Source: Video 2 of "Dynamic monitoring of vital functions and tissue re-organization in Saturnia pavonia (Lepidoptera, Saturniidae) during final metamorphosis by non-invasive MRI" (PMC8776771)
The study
The authors use non-invasive MRI at 9.4 T to follow living pupae of the Emperor Moth (Saturnia pavonia) during the last days before eclosion. Pupae are taken out of the cocoon, wrapped in foam rubber and scanned upright.

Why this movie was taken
It is the cine series meant for looking at cardiac motion. It shows one sagittal slice, 1 mm thick, of a male pupa, aligned to the course of the aorta; in the paper's other sagittal views dorsal is left and ventral right. There is no dye or label: grey level is the proton MR signal from a fast gradient-echo (FLASH) sequence, and air gives little signal. Data were collected for about 7 min and sorted afterwards by self-gating into 16 frames covering 3 s, so it is a reconstructed cycle, not a direct real-time recording. Field of view stated as 32 × 12 mm; no scale bar or clock. The pupa's exact age is not stated.

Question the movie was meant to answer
Is there visible motion inside the pupa on this time scale, and if so where and in what pattern?

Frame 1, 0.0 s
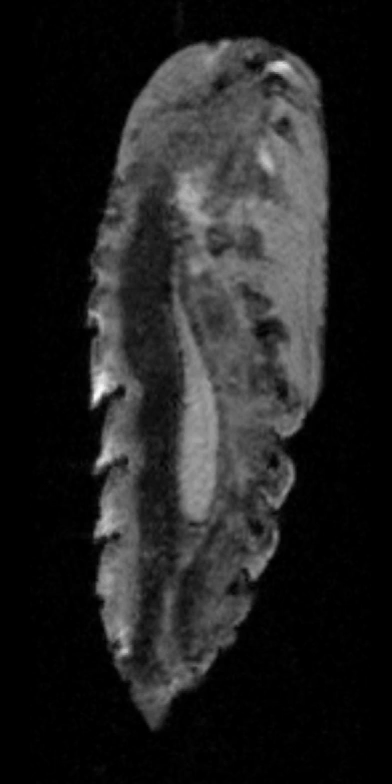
This is a male Emperor Moth pupa late in metamorphosis, when the adult is being built inside a sealed cuticle. The head and thorax lie at the rounded end, wing and appendage cases sheathe the ventral side, and the tapering abdomen shows folded intersegmental joints.

In moths generally, a dorsal tubular heart in the abdomen continues forward as the aorta. It pumps haemolymph in peristaltic waves that can reverse direction, while tracheae carry oxygen separately. Pupae may also move haemolymph and air by contracting abdominal muscles, so motion here need not be cardiac. The sorted cycle tests which structures move, and whether they move together or in sequence.

The heart should lie in the tissue layer just under the dorsal cuticle. That layer is brightest in a wedge beside the first deep abdominal fold, with lesser bright spots at the next folds. Inflowing haemolymph could do this, though one frame cannot separate flow from fixed tissue contrast. The long low-signal band beneath the layer is too broad and too deep to be the heart. In Manduca pupae, air sacs overlie the midgut dorsally (PMC4900654), and sacs that are partly compressed or moving look grey rather than black (PMC3061581); the band may be such a space, or slow fluid. Ventral to it, a smooth, high-signal, club-shaped organ is probably the midgut with its contents. Small, nearly black voids among the ventral tissues may be air-filled tracheae or sacs.

The abdomen is extended and the organ borders are mostly crisp, giving a reference position. One frame cannot reveal the heart's phase or even show that it is beating.

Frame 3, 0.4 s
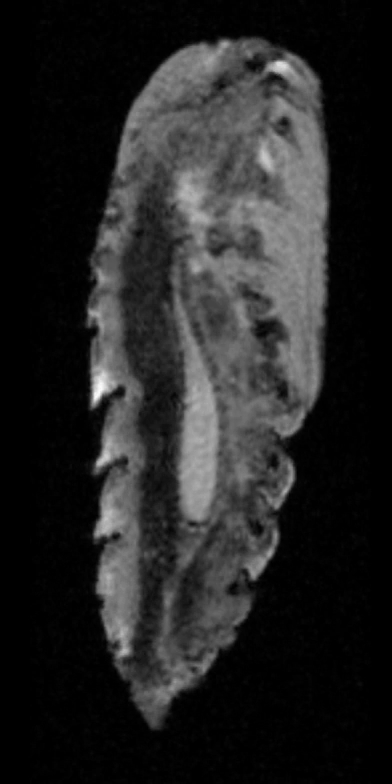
The dorsal tissue layer is already moving inside a still body wall. In the forward abdomen, ahead of the first deep fold, its inner margin edges toward the low-signal band, so the layer thickens slightly. Near the border with the thorax it thins instead, and in the rear abdomen it stays thick. Different stretches are therefore at different phases, as expected if a contractile tube such as the heart lies in this layer, though the shifts are still small.

The bright wedge beside the first deep fold and the spots at the folds behind it begin to lose signal. If they mark haemolymph that entered the slice, inflow there may be slackening; tissue settling through the slice could look the same. The high-signal tissue at the front of the dorsal band also dims a little without clearly moving.

The pupa makes no abdominal pumping stroke: the intersegmental folds, tail tip and wing-case border keep their positions. The probable midgut keeps its club shape, showing no peristalsis of its own, and its neck moves very slightly ventrally with the margin beside it.

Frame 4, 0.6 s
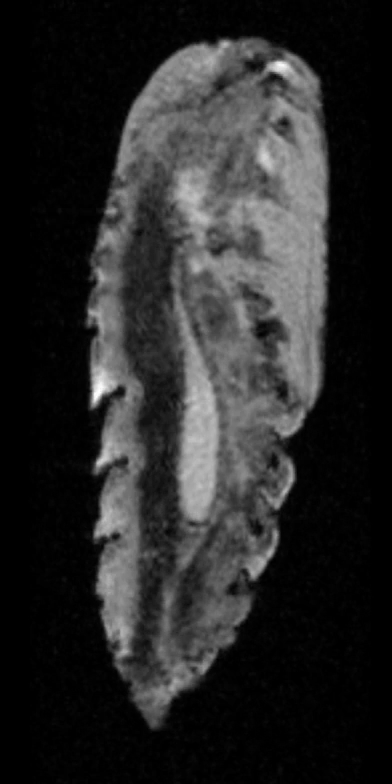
The signal along the dorsal wall keeps draining away, at the first deep fold and at the folds behind it. That would fit haemolymph inflow easing along this stretch, with the heart or its surrounding space between pulses; tissue moving through the slice remains an alternative. The high-signal tissue at the front of the dorsal band also dims relative to the wing cases. It looks bigger only because the whole picture is displayed brighter.

The dorsal layer is now at its thinnest so far near the border of thorax and abdomen, while it remains thick in the rear abdomen. The difference along the body persists from the last interval, which favours a process acting at different times in different segments over a single squeeze of the whole abdomen. The movement within this short step is small, so no direction of travel can be read from it alone.

The probable midgut barely moves. The intersegmental folds, tail tip and wing cases hold position, so any pumping here is not driven by the body wall.

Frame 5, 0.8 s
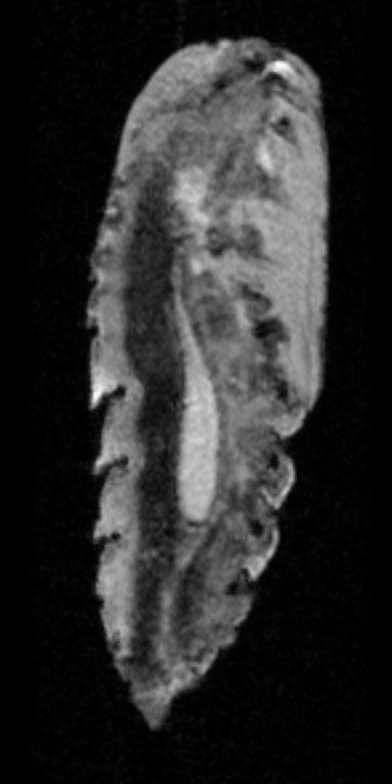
The two ends of the abdominal dorsal layer now move in opposite senses. In the forward abdomen its inner margin pushes clearly into the low-signal band, thickening the layer, while in the rear abdomen, behind the third deep fold, the margin draws back toward the cuticle and the layer thins. The body wall itself stays put, so fluid or soft tissue is being redistributed inside a fixed case. A heart that narrows at its rear while a stretch further forward fills would do this, and it would be the start of a forward beat; contraction of other internal muscles could also explain it.

The bright wedge beside the first deep fold continues to fade, as do the folds behind it. The high-signal thoracic tissue hardly changes.

The probable midgut follows the layer gently rather than acting alone: its tapered neck edges ventrally as the layer above it thickens, while its outline keeps the same width and no squeezing of its contents is visible.

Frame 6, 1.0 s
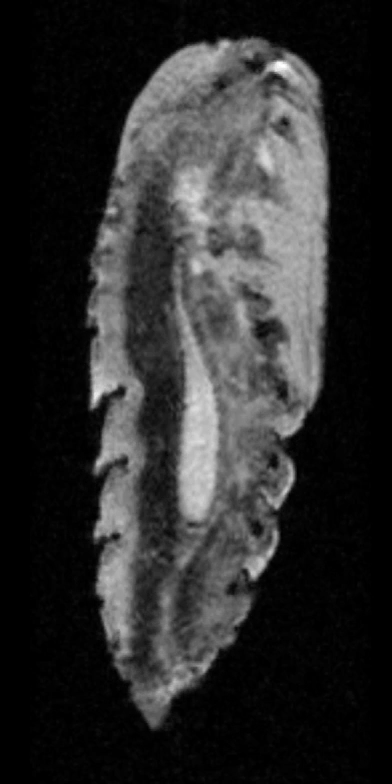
The opposed movement of the dorsal layer carries on. In the forward abdomen it is still thickening against the low-signal band, and behind the third deep fold it is still thinning, with the intersegmental folds fixed throughout. A slow, continuing displacement in the same sense over successive steps is hard to explain as noise and fits a narrowing that begins at the rear of the heart.

Meanwhile the flow-like signal in the dorsal wall has almost gone. The second and third folds are near the level of ordinary tissue and the first fold keeps only a remnant, so little fresh haemolymph is probably entering the slice here. Other holometabolous insects alternate between forward and backward heartbeats (PMC7688319), but nothing so far shows which way fluid is moving.

The neck of the probable midgut continues to shift very slightly ventrally, keeping its width, while its rounded rear end hardly moves. The small high-signal spot near the neck and the rounded low-signal patch ventral to it stay in place.

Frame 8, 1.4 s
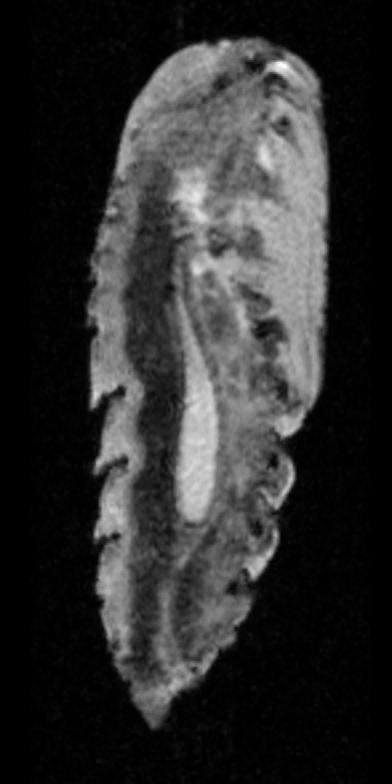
The narrowing of the dorsal layer has spread headward from the rear abdomen into the mid-abdomen. Between the second and third deep folds, where the layer was thick at 1.0 s, its inner margin retreats toward the cuticle by 1.4 s, while ahead of the first fold the layer stays thick. A thinning that begins at the rear and then reaches the segment in front is the pattern of a forward-travelling contraction, probably of the heart, although the heart tube itself is not resolved.

The abdominal organs follow. The rounded rear part of the probable midgut and the strands behind it edge dorsally beside the thinned stretch, while the tapered neck shifts ventrally beside the thick one, so the gut tilts without being squeezed. It is probably pushed and drawn by its neighbours.

The wall's flow-like signal stays low, but the tissue ventral to the gut's neck and the high-signal thoracic tissue begin to brighten, perhaps as haemolymph starts to move there. The intersegmental folds and tail tip stay fixed, so this is not an abdominal pumping stroke.

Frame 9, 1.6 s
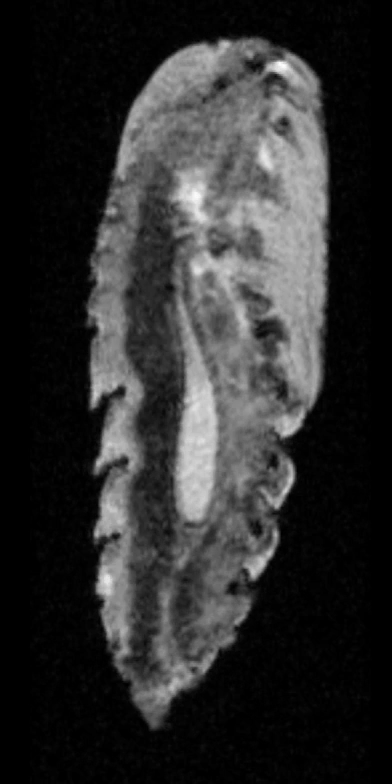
The narrowing of the dorsal layer deepens and creeps further headward. The layer between the second and third deep folds reaches its thinnest so far, and thinning now starts between the first and second folds, while ahead of the first fold it is still thick. The middle of the probable midgut edges dorsally beside the newly thinned stretch, its rear end having nearly completed its shift, so the gut is displaced in sequence rather than all at once.

A small patch of dorsal wall behind the third fold gains signal without moving. It lies where the layer is at its narrowest, so fresh haemolymph may be starting to enter as that stretch prepares to refill; inflowing fluid raises signal in this kind of sequence. A one-frame fluctuation or tissue moving through the slice cannot yet be excluded.

The high-signal thoracic tissue brightens a little more. The intersegmental folds and tail tip remain still, giving no sign of a body-wall pumping stroke.

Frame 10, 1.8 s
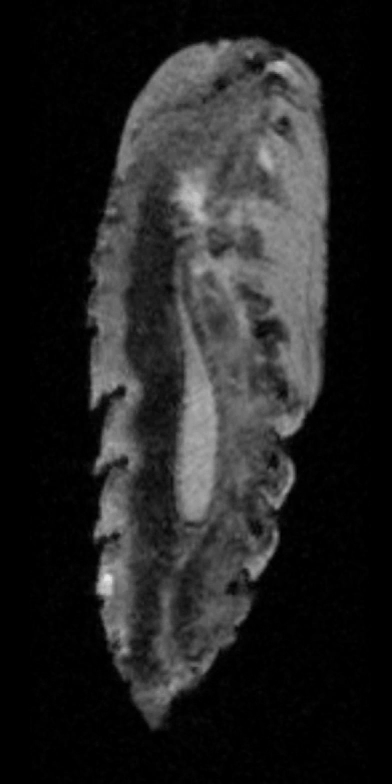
The strongest sign yet of moving haemolymph is in the dorsal wall of the rear abdomen. The small patch that gained signal at 1.6 s is now much brighter and more compact, in the same place behind the third deep fold. Its persistence and growth make a single-frame fluctuation less likely. The uniform dimming elsewhere is display rescaling, not a tissue response.

Fresh haemolymph entering the slice would probably do this, because its protons have not been saturated by earlier pulses; in Manduca pupae the dorsal vessel brightens in the same way with each pulse (PMC3061581). The patch lies in the layer under the dorsal cuticle, so it may mark a filling segment of heart or its surrounding space.

The layer's margins support a forward beat. Around the patch the layer begins to thicken again, while the narrowing moves on headward to the stretch between the first and second folds. The bright spot itself has not travelled. The probable midgut makes only very small movements, and the folds and tail tip stay fixed.

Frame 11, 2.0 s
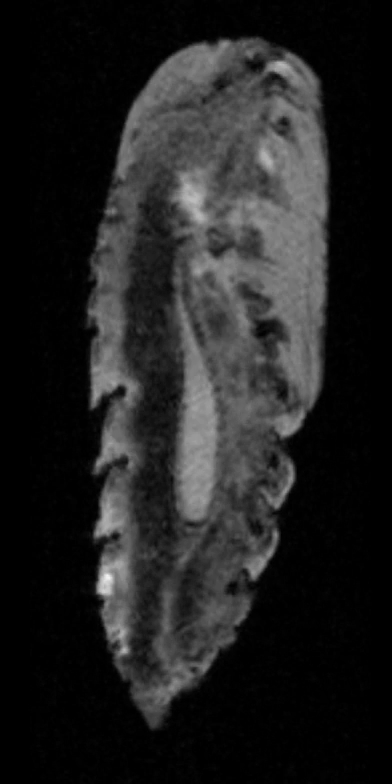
The flow-like signal now spreads both ways from the original patch. The patch behind the third deep fold strengthens, weaker spots come up in the next segment toward the tail, and the wall just in front of the third fold brightens by at least as much. Haemolymph is therefore probably entering a longer stretch of the heart or nearby spaces, and the tailward spots do not show backward flow. Wall tissue moving through the slice remains an alternative.

The narrowing of the dorsal layer keeps moving headward and now reaches the first deep fold and the tissue just ahead of it, while the rear layer, where the signal is rising, goes on thickening. That pairing suggests refilling behind a forward-travelling contraction.

The neck of the probable midgut starts to swing back dorsally as the layer beside it stops pressing ventrally. Its rear end and the low-signal crescent capping it hold position. The folds and tail tip do not move, so no body-wall stroke accompanies the change.

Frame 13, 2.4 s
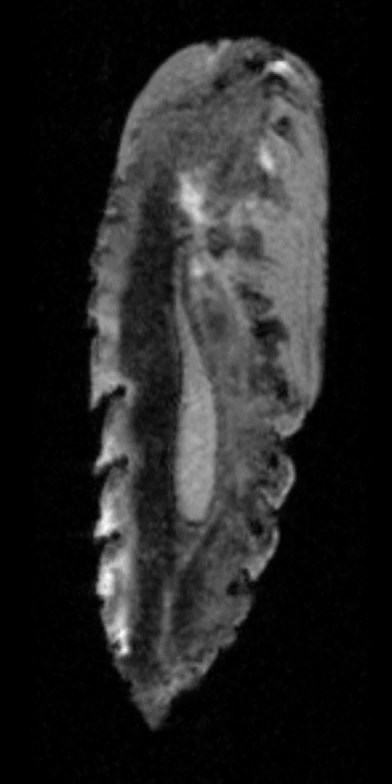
The pulse of flow-like signal in the rear dorsal wall is now at its strongest and spans several segments. The tailward spots have merged into a strong band, the wall in front of the third deep fold has become as bright as the original patch, and the second fold is brightening too. The patch itself levels off. Haemolymph probably fills a long stretch of heart or surrounding space, though tissue moving through the slice could also refresh the signal.

The narrowing of the dorsal layer has moved on to the first deep fold and the forward abdomen, where the margin retreats markedly toward the cuticle and the low-signal band widens. The rear layer has thickened again. A narrowing that travels headward with refilling behind it is what a forward heartbeat would produce.

The neck of the probable midgut moves dorsally with the retreating layer, reversing its earlier ventral lean, while the rear end has yet to return. The high-signal tissue in the thorax and the tissue ventral to the gut's neck also brighten, so fluid movement may extend beyond the abdomen. The folds and tail tip hold still.

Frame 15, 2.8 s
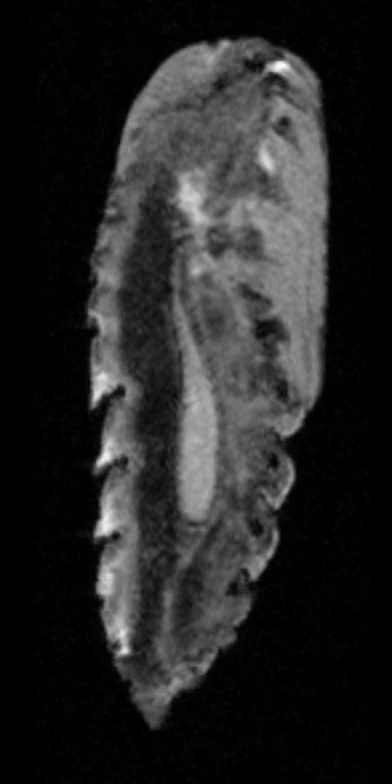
The pulse of flow-like signal shifts headward along the dorsal wall. The original patch and the tailward band lose much of their signal, the wall in front of the third deep fold has passed its peak, and the tissue at the second and especially the first fold grows brighter. Haemolymph inflow is probably ending in the rear and continuing further forward.

The layer's narrowing moves the same way. It now lies ahead of the first fold and is spreading toward the border with the thorax, while around the first two folds the margin is already pushing back ventrally. Two separate signs, brightness and thickness, thus travel from rear to front, which makes a forward heart wave the best explanation, although the heart tube itself is not resolved.

The rounded rear end of the probable midgut and the crescent capping it return ventrally, mostly between 2.4 and 2.6 s, while the neck goes on moving dorsally. The gut keeps its width and the folds and tail tip stay put, so it seems to be rocked from outside. Sorting the data into a closed cycle itself favours a return, but does not by itself produce this sequence along the body.

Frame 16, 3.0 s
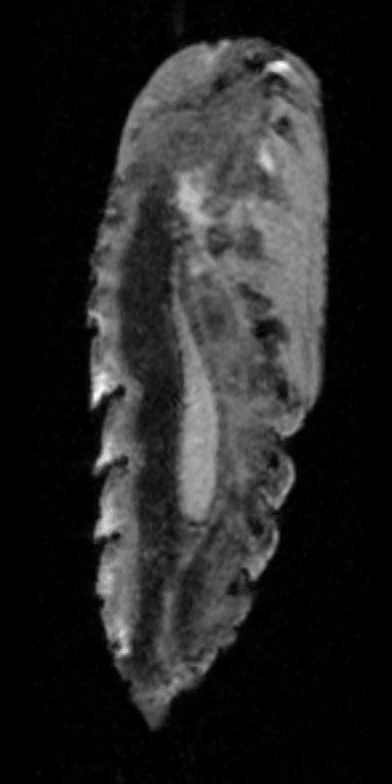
The pulse has left the rear of the abdomen and is now strongest further forward. The original patch, the tailward band and the wall in front of the third deep fold keep fading in place, while the wedge beside the first deep fold brightens further and the wall ahead of it gains a little. This supports the forward wave suggested at 2.8 s.

The narrowing of the dorsal layer has reached the front of the abdomen, where the margin draws back toward the cuticle up to the border with the thorax, and the rear layer is thick again. The body has come close to the state in which the series began, with a bright first fold, a thin forward layer and a thick rear one.

The probable midgut is almost settled, its rear end and capping crescent holding and its neck still edging dorsally, and the folds and tail tip remain fixed. The pattern across the series is a headward-travelling narrowing and brightening of the dorsal layer, with the gut rocked passively and no body-wall stroke. A forward heartbeat probably explains it best; internal muscle contraction or tissue shifting through the slice remains possible. A single sorted cycle cannot confirm rhythm or measure flow.

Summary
The developing moth lies in a rigid pupal case, and its abdominal contents shift within it while the folds, tail tip and wing cases stay fixed. The active structure is the tissue layer under the dorsal cuticle, where the heart should lie. A narrowing of this layer, about a fifth to a quarter of its thickness, starts in the rear abdomen at 0.6–1.0 s and is deepest there at 1.6 s. It passes the first deep fold at about 2.4 s, reaches the front of the abdomen by 3.0–0.0 s, and arrives at the thorax border by 0.6 s of the adjoining cycle. A flow-like brightening follows it: the rear segments peak at 2.2–2.6 s, the second fold at about 2.6 s and the first fold at 3.0–0.2 s. The probable midgut keeps its width and is rocked along, its neck moving ventrally from 0.0 to 1.6 s and back by 3.0 s, its rear end dorsally from 1.0 to 1.6 s and back at 2.4–2.8 s. Haemolymph moved headward by the dorsal heart probably explains this best, as in the forward beat known from other insects.

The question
The movie answers it well for where and in what pattern. It clearly shows internal motion: comparing 0.0 or 0.6 s with 1.6 s, and 1.6 s with 2.4 s, shows the dorsal layer and gut displaced. The pattern is a wave of narrowing that runs from rear to front over about half the body length in roughly 2.3 s, with brightening behind it and passive rocking of the gut. A body-wall pumping stroke is not seen. Thoracic tissue in front of the dorsal band also brightens and dims by nearly a fifth once per cycle, lowest at 0.6 s and highest at 2.4 s, so the pulse is not confined to the abdomen. The heart tube is not resolved, and flow direction is inferred from the wave. Sorting imposes a closed 3 s cycle, so rhythm and beat rate cannot be confirmed independently, but closing the cycle does not by itself create an orderly delay along the body.

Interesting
First, the dorsal layer is thick at one end of the abdomen while thin at the other: thin behind and thick in front at 1.6 s, reversed at 0.0 and 3.0 s. The phase changes steadily along the body, so this is a travelling wave and not a simple seesaw. Such a clear wave suggests that one beat direction dominated the 7 min, because mixing many backward beats would blur it. Confidence is moderate; real-time MRI with tracked layer thickness would test it.

Second, from the rear abdomen to the first deep fold, brightness peaks about 0.6 s after the layer is thinnest, while it is thickening again, which would suit haemolymph entering as the heart or its surrounding space refills. In Manduca pupae, haemolymph flowing through the dorsal vessel also gives the brightest MR signal (PMC3061581). Confidence is moderate, since tissue moving through the slice also brightens. Velocity-encoded MRI, or adjacent slices, could separate these.

Third, the broad dorsal band narrows and widens as the layer beside it moves, yet its core never brightens. It shows about a quarter of the wing-case signal, well above outside air, so it may be an air space only partly within the slice, or slow fluid, rather than flowing haemolymph. Confidence is low. Echo-time series or micro-CT of the same pupa could identify it, and optical heartbeat recording could then be aligned with its motion.

